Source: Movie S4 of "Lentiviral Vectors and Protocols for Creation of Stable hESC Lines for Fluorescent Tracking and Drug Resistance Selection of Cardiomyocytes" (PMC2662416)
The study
The authors build lentiviral vectors that put fluorescent proteins or drug-resistance genes under chosen promoters in human embryonic stem cells (H9), differentiate the cells as embryoid bodies, and use drugs to select first stem cells and later cardiomyocytes.

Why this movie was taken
It shows an example of a cluster ("cardiomyocyte spheroid") after the two-drug procedure. The line carries αMHC-Puro^r_Rex-Blar and αMHC-eGFP_Rex-Neor: the cardiac αMHC promoter drives puromycin resistance and eGFP, and the stem-cell Rex-1 promoter drives blasticidin and neomycin (G418) resistance. Green reports αMHC promoter activity. The cluster was filmed 3 days after puromycin selection, day 16 after embryoid body formation. There is a single view: the first frame is phase contrast (grey) and the last is eGFP fluorescence (green on black). Frame interval and scale are not given, and no clock or scale bar is visible in the frames supplied.

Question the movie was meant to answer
After drug selection, what does the cluster look like, does it move, and how is the eGFP signal distributed in it?

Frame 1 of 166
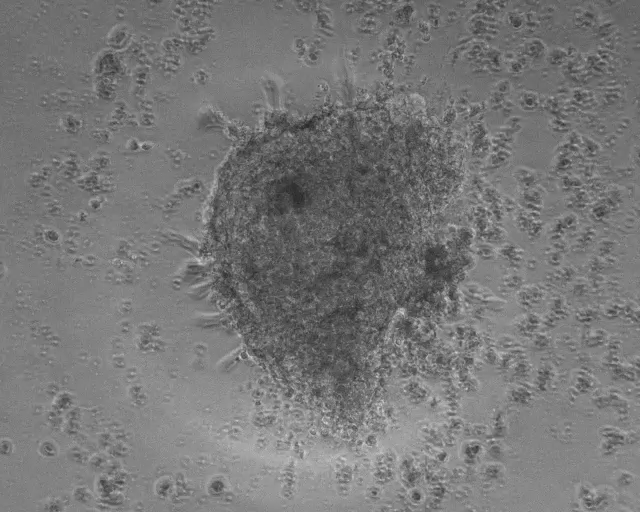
The system is a cluster of human ES-cell-derived cells that has come through two selections: first for Rex-1-active stem cells, then, after differentiation, for cells using the cardiac αMHC promoter. Puromycin blocks protein synthesis by prematurely releasing growing peptide chains, so only cells making enough αMHC-driven resistance protein should survive. The same promoter drives eGFP, which should therefore mark the survivors. Immature human cardiomyocytes are known to fire spontaneously; calcium released in each cell drives sarcomere shortening, and gap junctions pass the excitation to neighbours, so a well-coupled cluster can contract as a unit. The movie asks whether this one moves that way and which parts of it express eGFP.

Three days after puromycin, the survivors hold together as a compact, multilayered mass, too thick for phase contrast to resolve individual cells. Its darker patches are probably thicker or denser tissue, perhaps with trapped dead cells. Thin processes fan out from its margin, probably spread cells or protrusions anchoring it to the dish. Rounded cells and granular fragments litter the surroundings, consistent with puromycin killing non-cardiac cells, though ordinary culture death could contribute. One phase image cannot show beating or cell identity; both await the later frames.

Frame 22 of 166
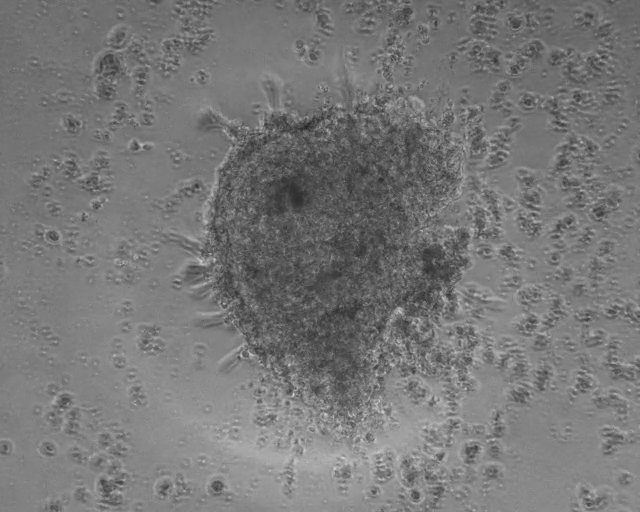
The cluster twitches, most simply because its cells are contracting. It rests for about ten frames, then shortens within about four, holds that shape for a few more, and by the current frame has relaxed roughly halfway. The tapered end makes the largest movement, drawing up toward the middle; the dark lobe, the paler lobe beside it and the margin bearing most of the processes also come inward. The more distant debris stays put, so this is deformation of the tissue rather than drift of the dish. The outer ends of several processes hold their positions as the tissue edge pulls back, supporting the idea that they are attached to the dish.

Underneath, calcium-triggered sarcomere shortening is the probable motor. All parts of the cluster start moving in the same frame, which fits excitation shared through gap junctions, though neither voltage nor calcium is imaged and a wave faster than one frame would look the same. The tissue loses about 4 to 8% of its projected area wherever it can be followed, including within the dark lobe, so shortening is widespread rather than confined to one spot that drags everything else.

The cluster has not yet regained its starting shape, and the frame interval is unknown. One twitch alone cannot be called rhythmic beating.

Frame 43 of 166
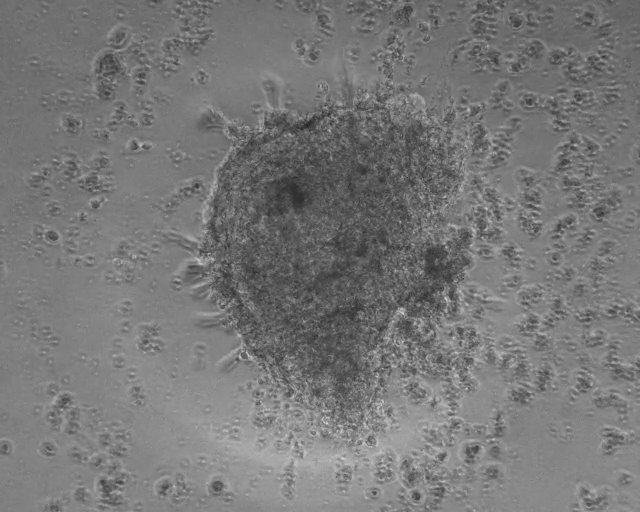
The cluster finishes relaxing and then rests. The tapered end, the process-bearing margin and the dark lobe all move back outward, most of the remaining change coming in the first few frames with a small, slowly fading remainder, while the more distant debris stays still. From then on the tissue holds nearly the same shape. The shortening seen earlier was therefore reversible, which argues against slow compaction or detachment and fits a muscle twitch followed by a quiet phase.

In cardiomyocytes, relaxation follows when calcium is pumped back into the sarcoplasmic reticulum by SERCA, a pump shown to work in human stem-cell-derived cardiomyocytes [PMC3069979], and expelled by the sodium-calcium exchanger, so cross-bridges detach. Elastic recoil of the tissue, probably helped by its attachments to the dish, would then restore its shape. During the pause, pacemaker-like cells may be slowly depolarizing toward the next action potential, but neither voltage nor calcium is imaged.

One shortening and relaxation is now complete. A second twitch would show that the cells can be re-excited; regular rhythm would need at least three.

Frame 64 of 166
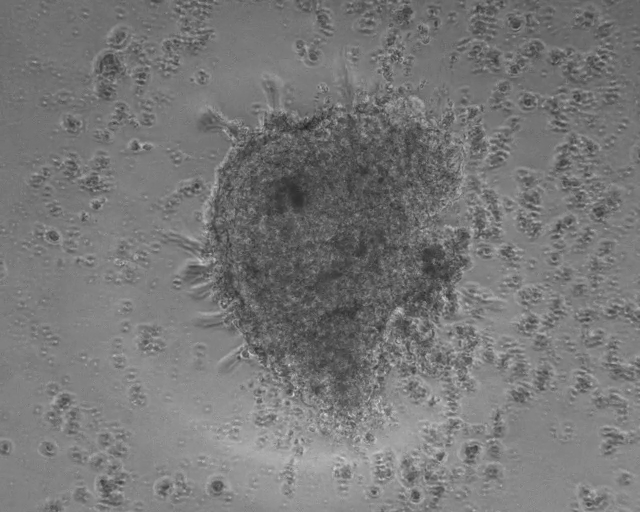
The cluster appears to contract a second time, but this is the same twitch shown again. The tissue rests for nearly half the interval, shortens within about four frames, holds, and is about half relaxed at the current frame. Each step falls 42 frames after its counterpart in the first twitch, and even the fine image grain and the flicker of a stuck camera pixel recur at that spacing, which living tissue could not produce. The clip has been looped.

The cells have therefore not been shown firing again, and the 42 frames are the length of the clip, not a beat interval. So far the evidence is for one contraction followed by a quiet phase; spontaneous pacemaking remains likely for immature cardiomyocytes but is not demonstrated by this replay.

The replay does allow the strain to be read again. The dark patch deep in the cluster moves about a quarter as far as the tapered end, so the tissue shortens toward a region near that patch. This may be where it is anchored, or simply where opposing pulls balance; the small movement does not mean the tissue there is passive, because the stretch between the patch and the nearby margin shortens by about 5%.

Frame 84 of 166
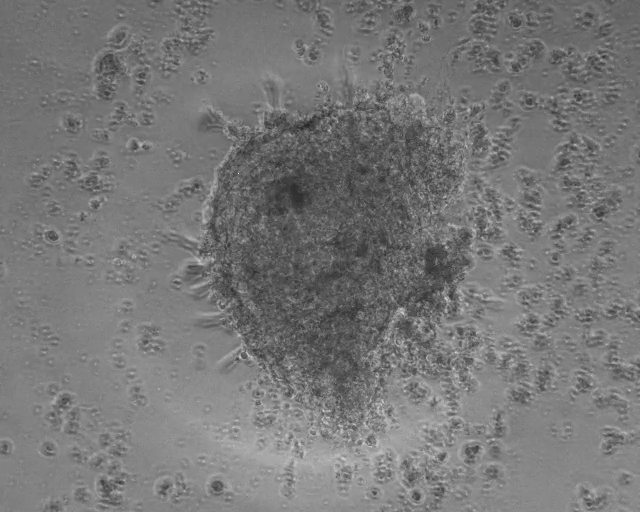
The replayed twitch finishes: the tapered end, the lobes and the process-bearing margin move back outward in the first few frames, and the cluster then rests to the current frame. This is the earlier relaxation shown over again, so it adds no second recovery. It cannot show that the tissue returns to the same shape beat after beat, and the rest says nothing about beat rate, because the loop decides when the next contraction appears.

The single recorded twitch still has a telling shape. The tissue takes about four frames to shorten but longer to let go, with a small remainder that fades over several more frames. That is the usual order in heart muscle, where calcium is released faster than it is removed and cross-bridges detach late; viscous recoil of a thick cluster would also slow the return. Calcium is not imaged, so the movie does not separate these.

The return to the resting outline within this one twitch still argues against lasting compaction or detachment.

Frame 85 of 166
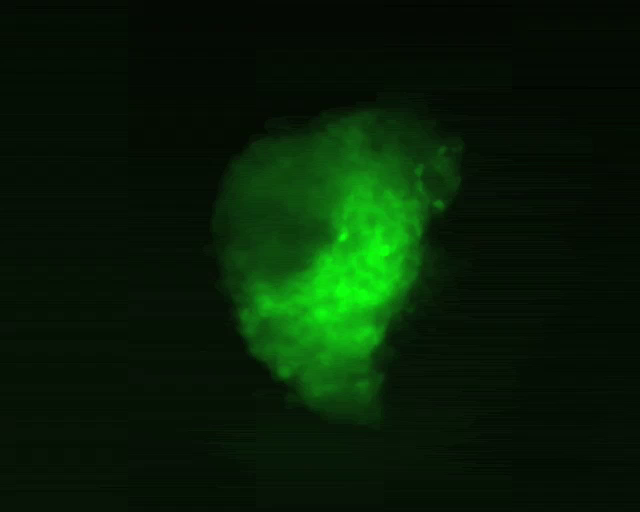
The movie switches here from phase contrast to a separate eGFP clip, so the abrupt change is not a cell response. The reporter shows where cells have used the αMHC promoter: most strongly in a broad, cell-textured band through the middle of the cluster, with an arm reaching the process-bearing side just above the tapered end. The tapered end itself is much weaker, and a few separate bright cells sit in the pale lobe. The rounded part containing the dark patch has about a third of the band's signal, and the surrounding debris is essentially unlabelled, as expected if it is mainly dead or non-cardiac material.

The dark lobe is also dim for eGFP, yet it and the rounded part lost about as much area during the phase-contrast twitch as the tissue lying under the bright band. Passive tissue pulled by the band would more simply be carried along or stretched, so reporter-dim cells probably contract too, although squeezing by neighbours or labelled cells at another depth could contribute. Dim need not mean non-cardiac: puromycin resistance and eGFP sit on separate vectors, so insertion site, silencing or copy number could uncouple them, and depth or focus could weaken the signal. Because eGFP is long-lived, its brightness does not report calcium or beat phase.

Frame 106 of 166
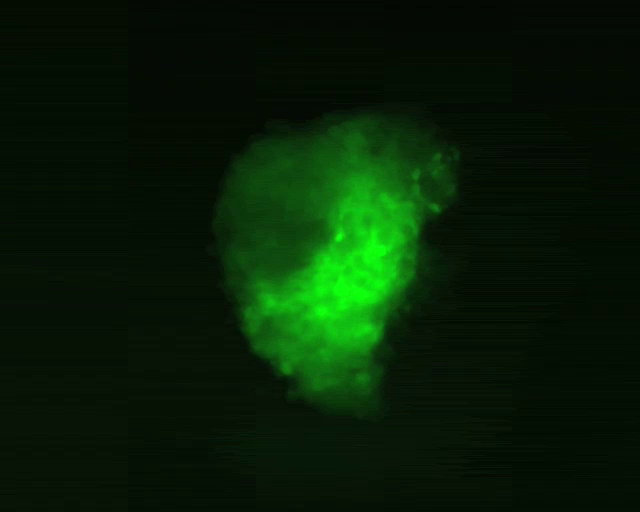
The cluster contracts in the eGFP clip too, now with its αMHC-reporter tissue visible as it moves. It rests for most of the interval, then shortens within a few frames and remains shortened at the current frame. The tapered end draws up toward the bright band, and the separate labelled cells in the pale lobe move inward and close together by about 6%, so that lobe shortens rather than merely being carried.

This clip has a longer rest before the twitch than the phase clip, and it was recorded in another imaging mode, so this is very probably a different contraction. Each region moves in nearly the same direction and by nearly the same amount as before, which is the real evidence that the same tissue is excited repeatedly. The two clips may not be continuous in time, so they give no beat interval.

The αMHC-positive band loses area as it shortens, which fits working cardiomyocytes there. But the dim rounded tissue loses a similar 4 to 8%, and its margin moves about a third as far as the tapered end, so it does not behave as a rigid load. Reporter brightness therefore does not predict where shortening happens; dim cells probably contribute, though out-of-focus light and tissue at other depths limit this comparison.

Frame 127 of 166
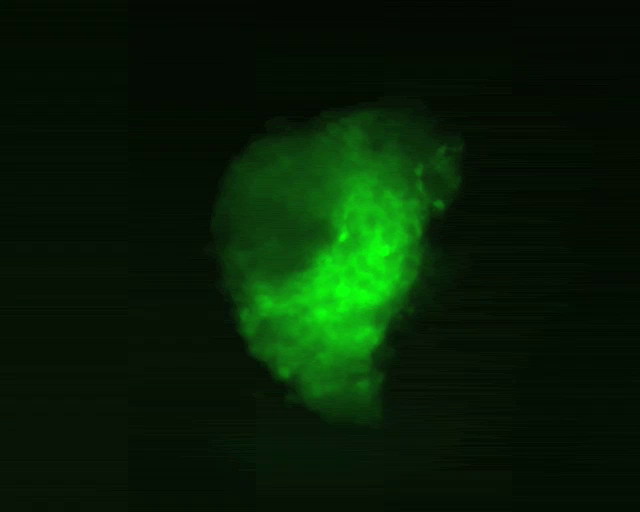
The cluster relaxes from this contraction and settles into rest. It stays shortened at first, re-extends over a few frames, and then holds nearly the same shape for the rest of the interval. The tapered end moves away from the bright band, while the lobe with the separate labelled cells swings outward on the other side. Landmarks near the band's centre move about a third as far as the tapered end, and the dim rounded margin likewise, so the whole cluster lengthens, labelled and dim parts alike, reversing the earlier shortening.

Underneath, calcium is probably being cleared and cross-bridges released, with elastic tissue and attachments pulling the cells back out.

The eGFP pattern itself persists. On relaxation the band dims by only about 2% and its dark gaps become very slightly clearer, while the cluster's total signal is unchanged, most simply because relaxed cells spread the same protein over a larger area or shift in focus. New promoter activity would not come and go with a twitch.

A complete twitch and recovery in labelled tissue shows that reporter-positive cells belong to the contracting tissue. It does not show that they alone generate the force.

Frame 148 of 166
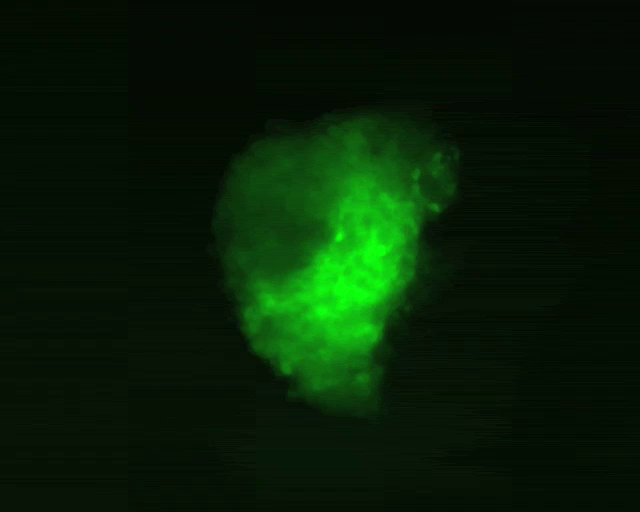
The cluster seems to contract a second time in the eGFP clip, but this is again the same twitch replayed. The tissue rests, shortens within a few frames and is still shortened at the current frame, with the tapered end and the lobe bearing the separate labelled cells drawing inward exactly as before. Every frame matches the one 41 frames earlier, down to the fine noise and the flicker of a stuck camera pixel, so the eGFP clip is looped like the phase-contrast one.

No new action potential or calcium release has been recorded here. The 41-frame spacing is a clip length, and its nearness to the 42 frames of the phase-contrast loop says nothing about regular pacemaking.

What stands is one twitch in each of two separate clips. Their shortened phases last about 10 and 11 frames, which suggests similar contraction kinetics if the clips share a frame rate. The slight brightening and closer packing of the αMHC-positive band on shortening is likewise one observation shown twice.

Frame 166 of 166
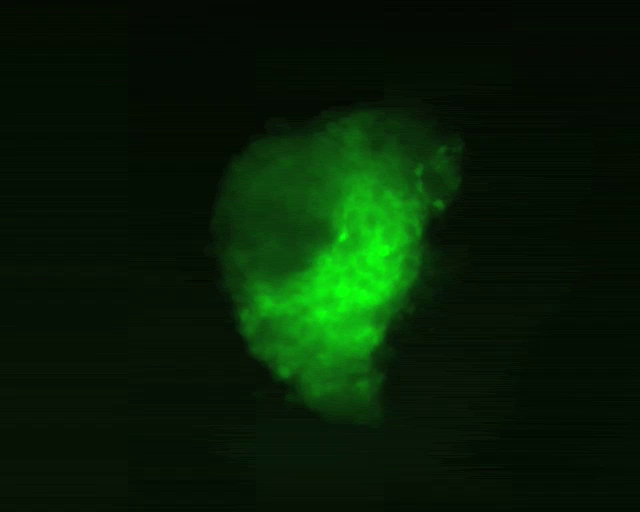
The replayed eGFP twitch relaxes and the movie ends with the cluster at rest. The tapered end extends away from the bright band, the lobe with the separate labelled cells moves outward, and the dim rounded margin moves out by a smaller amount; after roughly the first half of the interval little changes. This repeats the recovery already seen in this clip, so it is not an independent second relaxation.

The αMHC-positive band reopens very slightly, as expected if the cells spread apart or shift in focus once calcium is cleared and cross-bridges detach. A change that reverses within a single twitch fits packing or focus, not reporter expression.

Three days after puromycin, then, the surviving tissue contracts and recovers fully, once in each of the two clips. eGFP is concentrated in one band, but shortening is spread through bright and dim tissue alike. That supports enrichment for working cardiomyocytes and suggests that some contracting cells express little visible eGFP. It cannot show that every survivor is cardiac, or that the rhythm is regular; calcium imaging and sarcomere staining would test which cells drive the beat, and an unlooped recording would give its rate.

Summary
Human ES-cell derivatives that survived selection for cardiac αMHC-driven resistance form a compact cluster that twitches and recovers. Only two contractions were recorded, one per clip. In phase contrast the cluster rests, shortens from frame 11, is half relaxed at 22 and at rest by 43; frames 43 to 84 replay frames 1 to 42. In the eGFP clip, which begins at 85, it shortens from frame 102, relaxes between about 110 and 115 and rests; frames 126 to 166 replay 85 to 125. Distant debris stays still, so the tissue itself deforms. The spacings of 42 and 41 frames are loop lengths, not beat intervals, and real time is unknown.

The probable mechanism is spontaneous depolarization spreading through gap junctions, with calcium release driving sarcomere shortening and calcium removal permitting relaxation. Elastic tissue and attachments would then restore the resting shape. None of these steps is imaged, but the whole cluster starts to move within one frame, as expected of coupled tissue. The αMHC reporter is concentrated in a central band, while shortening of roughly 3 to 8% in area occurs in bright and dim tissue alike. The eGFP pattern persists through the twitch, as expected for a long-lived protein.

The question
The cluster is a dense, multilayered mass with marginal processes, surrounded by debris (frame 1). It moves by reversible contraction (11 to 25 in phase; 102 to 115 in eGFP), most strongly at the tapered end and the pale lobe. eGFP is uneven: strong in the central band, weaker in the tapered end, dim across the rounded side and dark lobe, and present in a few separate cells in the pale lobe (85, 125).

The movie clearly answers what this cluster looks like, that it contracts, and how its visible eGFP is distributed. Two clips with the same movement pattern make recurrent beating very likely. Because both are looped, beat rate and regularity cannot be read. Cardiomyocyte enrichment is only partly supported, because the movie cannot show purity or which cells generate force.

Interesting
Dim tissue persists three days after puromycin, and it shortens about as much as the bright band in both clips. If only the band contracted, the dim part should be carried or stretched instead. I am moderately confident that many dim cells are contractile, perhaps cardiomyocytes with a silenced or poorly expressed eGFP vector or cells obscured by depth. Squeezing by neighbours and overlap of layers remain possible. Sectioning and co-staining for troponin, eGFP and the resistance transcript would separate these.

The phase-dark lobe moves, shows little eGFP and also loses about 5% of its area, so simple carriage by labelled tissue does not explain it well. Confidence is modest, because the image is a projection of a thick cluster. Simultaneous calcium and strain imaging, then cutting the lobe free, would test whether it contracts by itself.

Displacement is uneven even though shortening is widespread: the tissue moves least near the dark patch and the neighbouring rounded margin. Outer ends of several processes stay put while the edge retracts, so attachments probably set this fixed region, but a balance of pulls would look similar. Traction-force microscopy and local detachment would distinguish them.

